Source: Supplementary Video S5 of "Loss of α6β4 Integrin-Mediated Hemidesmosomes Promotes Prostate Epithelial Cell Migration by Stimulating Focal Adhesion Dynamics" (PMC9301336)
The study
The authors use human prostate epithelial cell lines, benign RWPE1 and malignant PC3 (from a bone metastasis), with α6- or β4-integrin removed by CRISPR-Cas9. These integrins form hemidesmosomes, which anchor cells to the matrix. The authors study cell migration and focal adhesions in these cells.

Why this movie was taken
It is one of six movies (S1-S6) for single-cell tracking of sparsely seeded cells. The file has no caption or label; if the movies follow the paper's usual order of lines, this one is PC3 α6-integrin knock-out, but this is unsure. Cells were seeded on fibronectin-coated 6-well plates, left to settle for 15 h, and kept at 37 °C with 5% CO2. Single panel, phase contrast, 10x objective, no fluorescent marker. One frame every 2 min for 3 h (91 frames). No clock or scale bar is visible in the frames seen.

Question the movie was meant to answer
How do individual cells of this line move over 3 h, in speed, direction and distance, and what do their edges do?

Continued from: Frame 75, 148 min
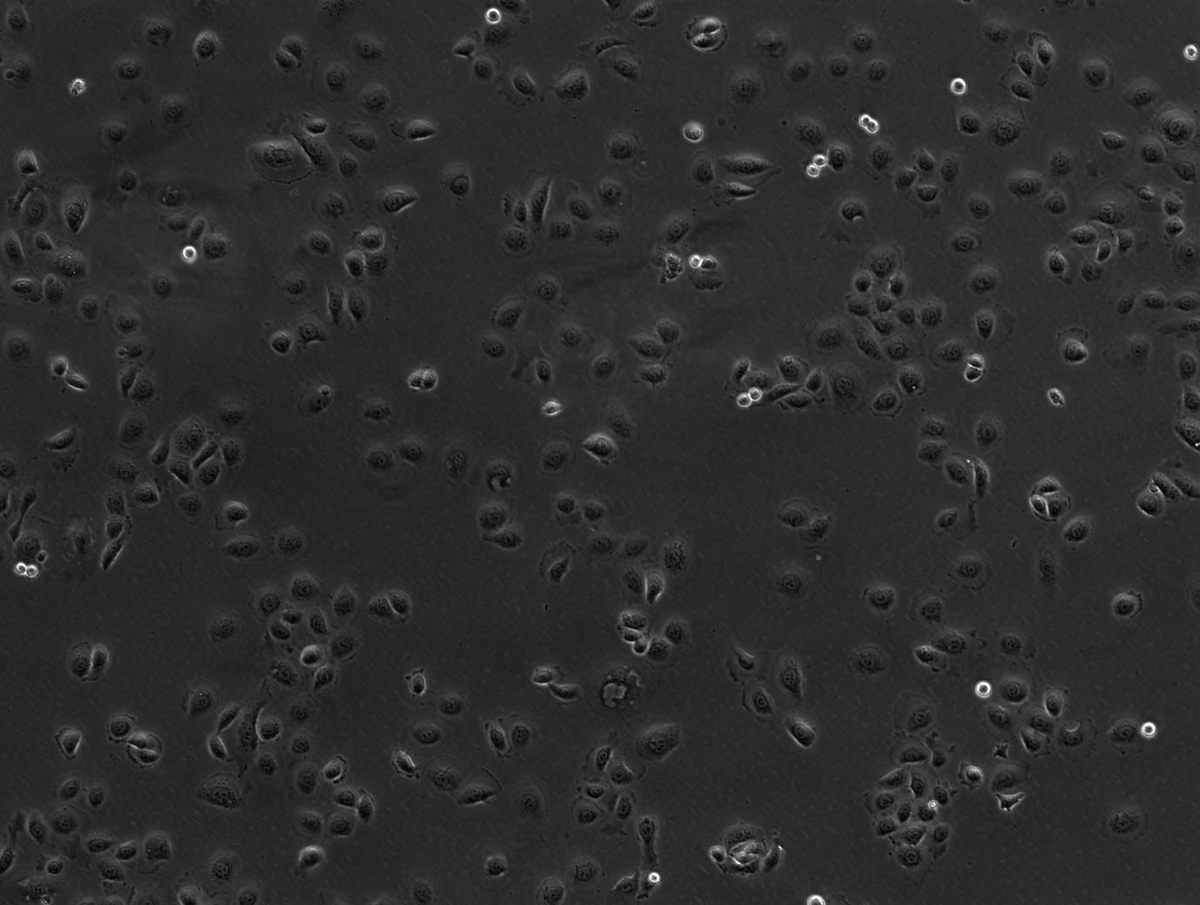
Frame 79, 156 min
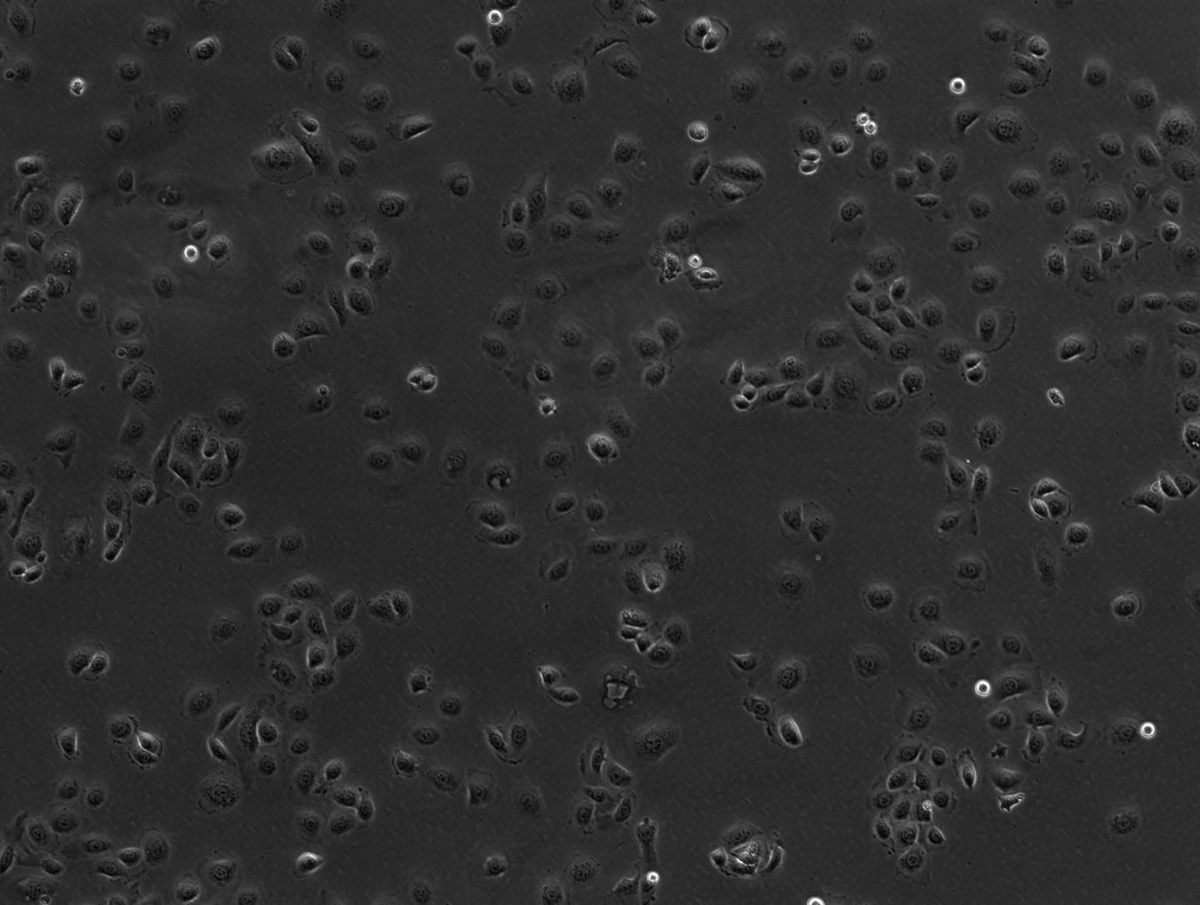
Readhesion dominates this interval, with no clear new cytokinesis. In the upper right, the pair born by 142 min enlarges and loses brightness as it settles onto the substrate, whereas the neighbouring pair born at 148 min stays small and refractile. That order fits daughters regaining adhesion as cortical tension relaxes after division. The pair near the left edge, probably the one born at 130 min, also dims and broadens.

The bright oval beside the compact right-hand cluster becomes a pointed spindle by 156 min without dividing, so its earlier rounding was probably contraction rather than mitotic entry. The sphere above that cluster remains single.

To the right of the large island, one cell fans a thin lamella from one side while its nucleus barely moves. Near midfield, a spread cell instead draws in its pointed edge and becomes rounder and brighter, through contraction or early mitotic rounding. Edge turnover still exceeds net migration.

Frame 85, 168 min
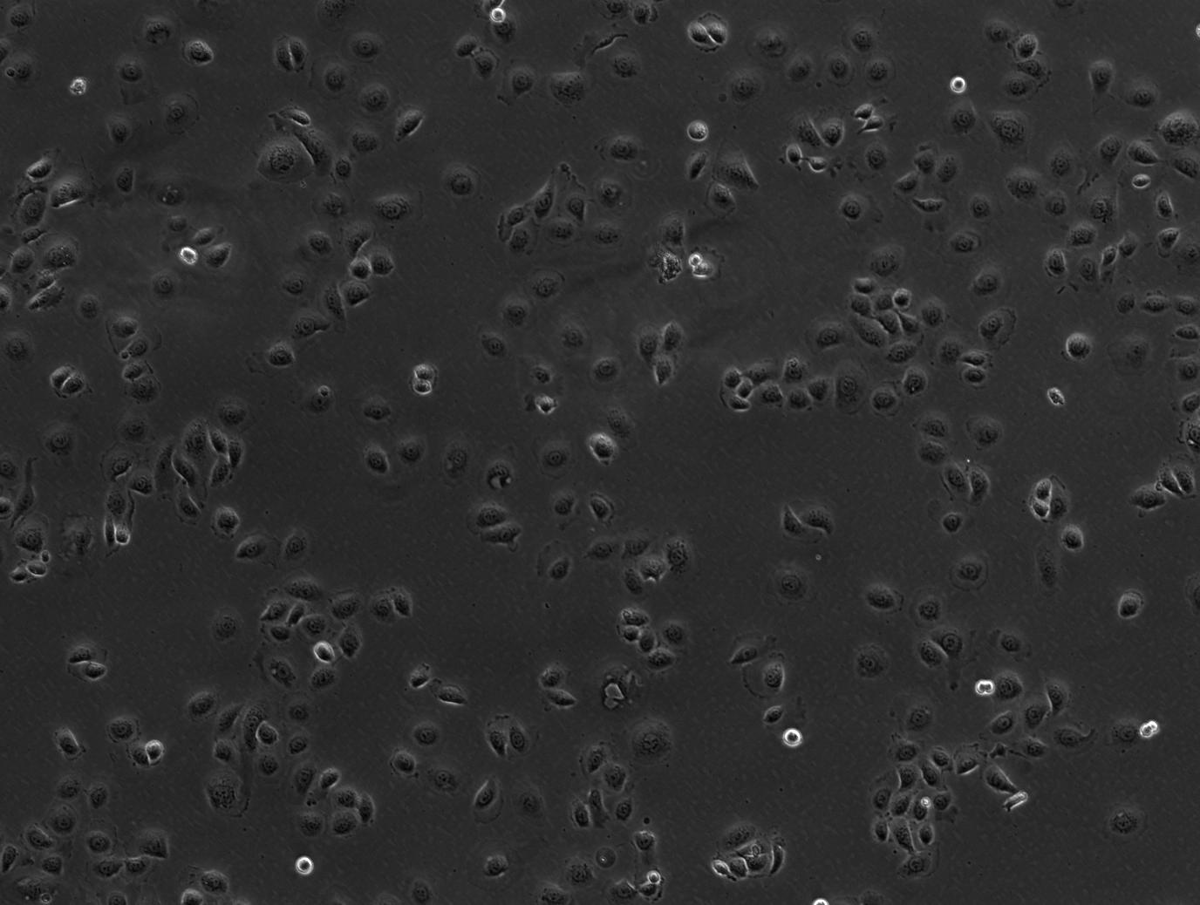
Several long-rounded cells now complete division. The sphere above the compact right-hand cluster, round since about 138-142 min, is still single at 164 min, widens at 166 min and is two touching lobes by 168 min, which confirms its mitotic reading. A sphere near the right edge, formed from the elongated cell that rounded up after about 120 min, also lengthens at 166 min and is double-lobed by 168 min.

In the upper centre, a small bright sphere stays single while a crawling neighbour that already touches it spreads a broad, ragged lamella around it by 166-168 min; this is contact between two cells, not cytokinesis.

Others round up: a bright, elongated lower-central cell pulls in its pointed end by about 164 min and is a sphere by 166 min, as is a cell near the lower left. Both could be entering mitosis.

In the upper right, the pair born at 148 min loses its bright rims and becomes pointed within 20 min, while the neighbouring older pair moves apart behind ragged edges, probably on new adhesions to fibronectin.

To the right of the large island, the cell that had fanned out a one-sided lamella withdraws it and turns compact. Most spread cells still gain little ground.

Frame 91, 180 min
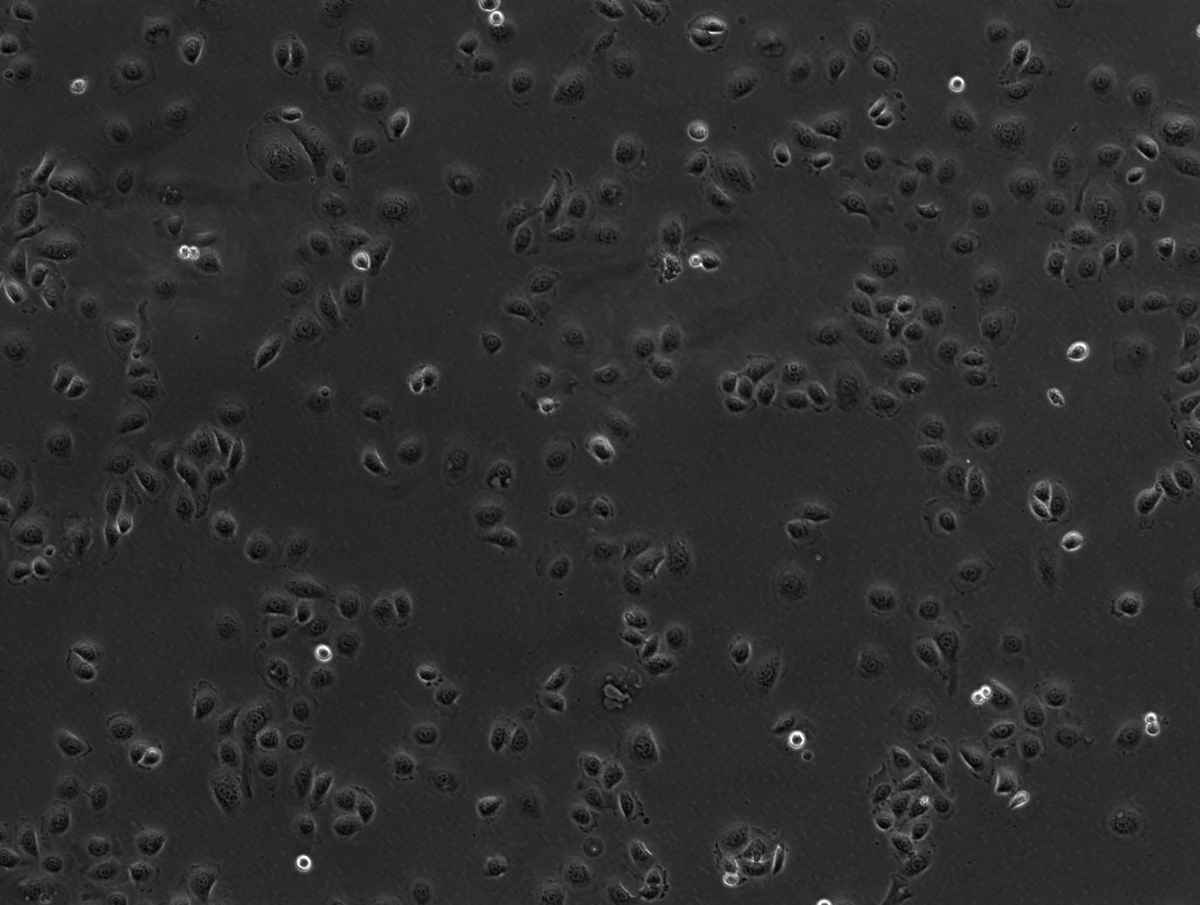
Division and failed readhesion continue to the end of the movie. The bright oval near the upper left becomes two touching lobes by about 172-174 min, fitting cytokinesis. In a cluster to its right, a cell rounds up beside its neighbours, and another in the lower-left cluster tightens into a sphere; both may be entering mitosis.

The two lower-right pairs, already double-lobed at 168 min, stay refractile and swivel as units, probably because their adhesions are still too weak to resist rotation. In the upper right, the pair born at 148 min draws back from its pointed shapes into compact ovals, so its respreading was reversible.

A large upper-left cell spreads a broad lamella around a nearly fixed nucleus, while a cell to its lower right stretches into a spindle with only a small shift. Over 3 h, most cells rework their edges more than they relocate. Whether α6 loss causes this cannot be judged without a control.

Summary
These cells, probably PC3 lacking α6-integrin, hold fibronectin through other receptors, presumably α5β1 among them. They must balance actin-driven protrusion, adhesion and myosin contraction. For 3 h most attached cells pushed out ragged lamellae and withdrew them while their nuclei moved little, as if protrusions rarely gained lasting traction.

The most conspicuous shape changes came from the cell cycle. Cells gave up flat contact and became refractile spheres, as expected when focal adhesions are released at mitotic entry [PMC9106588] and cortical tension rises. About twenty then split within minutes: midfield by 24 min, below the large island at 52-54 min, at its right side by 110-112 min, and in the upper right by 142 and 148 min. In twelve followed throughout, about 42-58 min passed between losing flat contact and becoming two lobes. Daughters took roughly 8-40 min to begin reattaching, and some retracted again. Not every compact, bright cell divided: one at the lower left respread by about 74 min, and one oval re-elongated by 156 min. Divisions and new rounding continued to the end.

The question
Edge behaviour is clear: lamellae are ragged, short-lived and often without a stable front. One cell in the left-central cluster extended by 136-138 min and largely withdrew by 142 min. Flat cells that could be tracked shifted a median of about one third of a rounded-cell diameter per hour, along a path of about 0.8 diameter, and nine in ten shifted less than about 1.1 diameters, with no clear shared direction. A few crawled farther. No scale bar is visible, and tracking breaks favour slow cells.

The longest journeys, such as the granular cell's until about 96 min, were probably drift and should be excluded, as should mitotic cells. Movies S4 and S6 show similar flat cells, unlike the smaller, rounder cells of S1-S3, which supports a PC3 line here. Measured the same way, the median hourly shift was slightly lower in S4 and about one and a half times as large in S6. If S4 is the parental line, the small displacements are therefore no sign that α6 loss slows these cells; in wound closure, PC3 cells lacking α6 migrated faster than their parent [PMC9307480]. One unlabelled field per line cannot settle it.

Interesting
First, sister cells can readhere at different times. Those below the island began at least 10 min apart, and the later one rounded up again before flattening; the lower-central pair also retracted before flattening again. Sisters may inherit unequal adhesion remnants, or local fibronectin may vary. I am fairly sure of the timing but not the cause. Imaging paxillin and active β1-integrin through division, on uniform and patterned fibronectin, would test this.

Second, a sphere in the upper centre, which stopped drifting by 26 min, was still single and refractile at 180 min, far longer than the spheres that divided. It could be arrested in mitosis, dead or simply unable to spread. I am confident it persists, but not what it is. A histone reporter with a viability dye would separate these.

Third, a very large upper-left cell keeps a broad lamella while a smaller neighbour works its way around it. It could be a polyploid giant cell, as seen in PC3 cultures [PMC11810791], or merely well spread. This is speculative; DNA-content staining and longer imaging would decide.

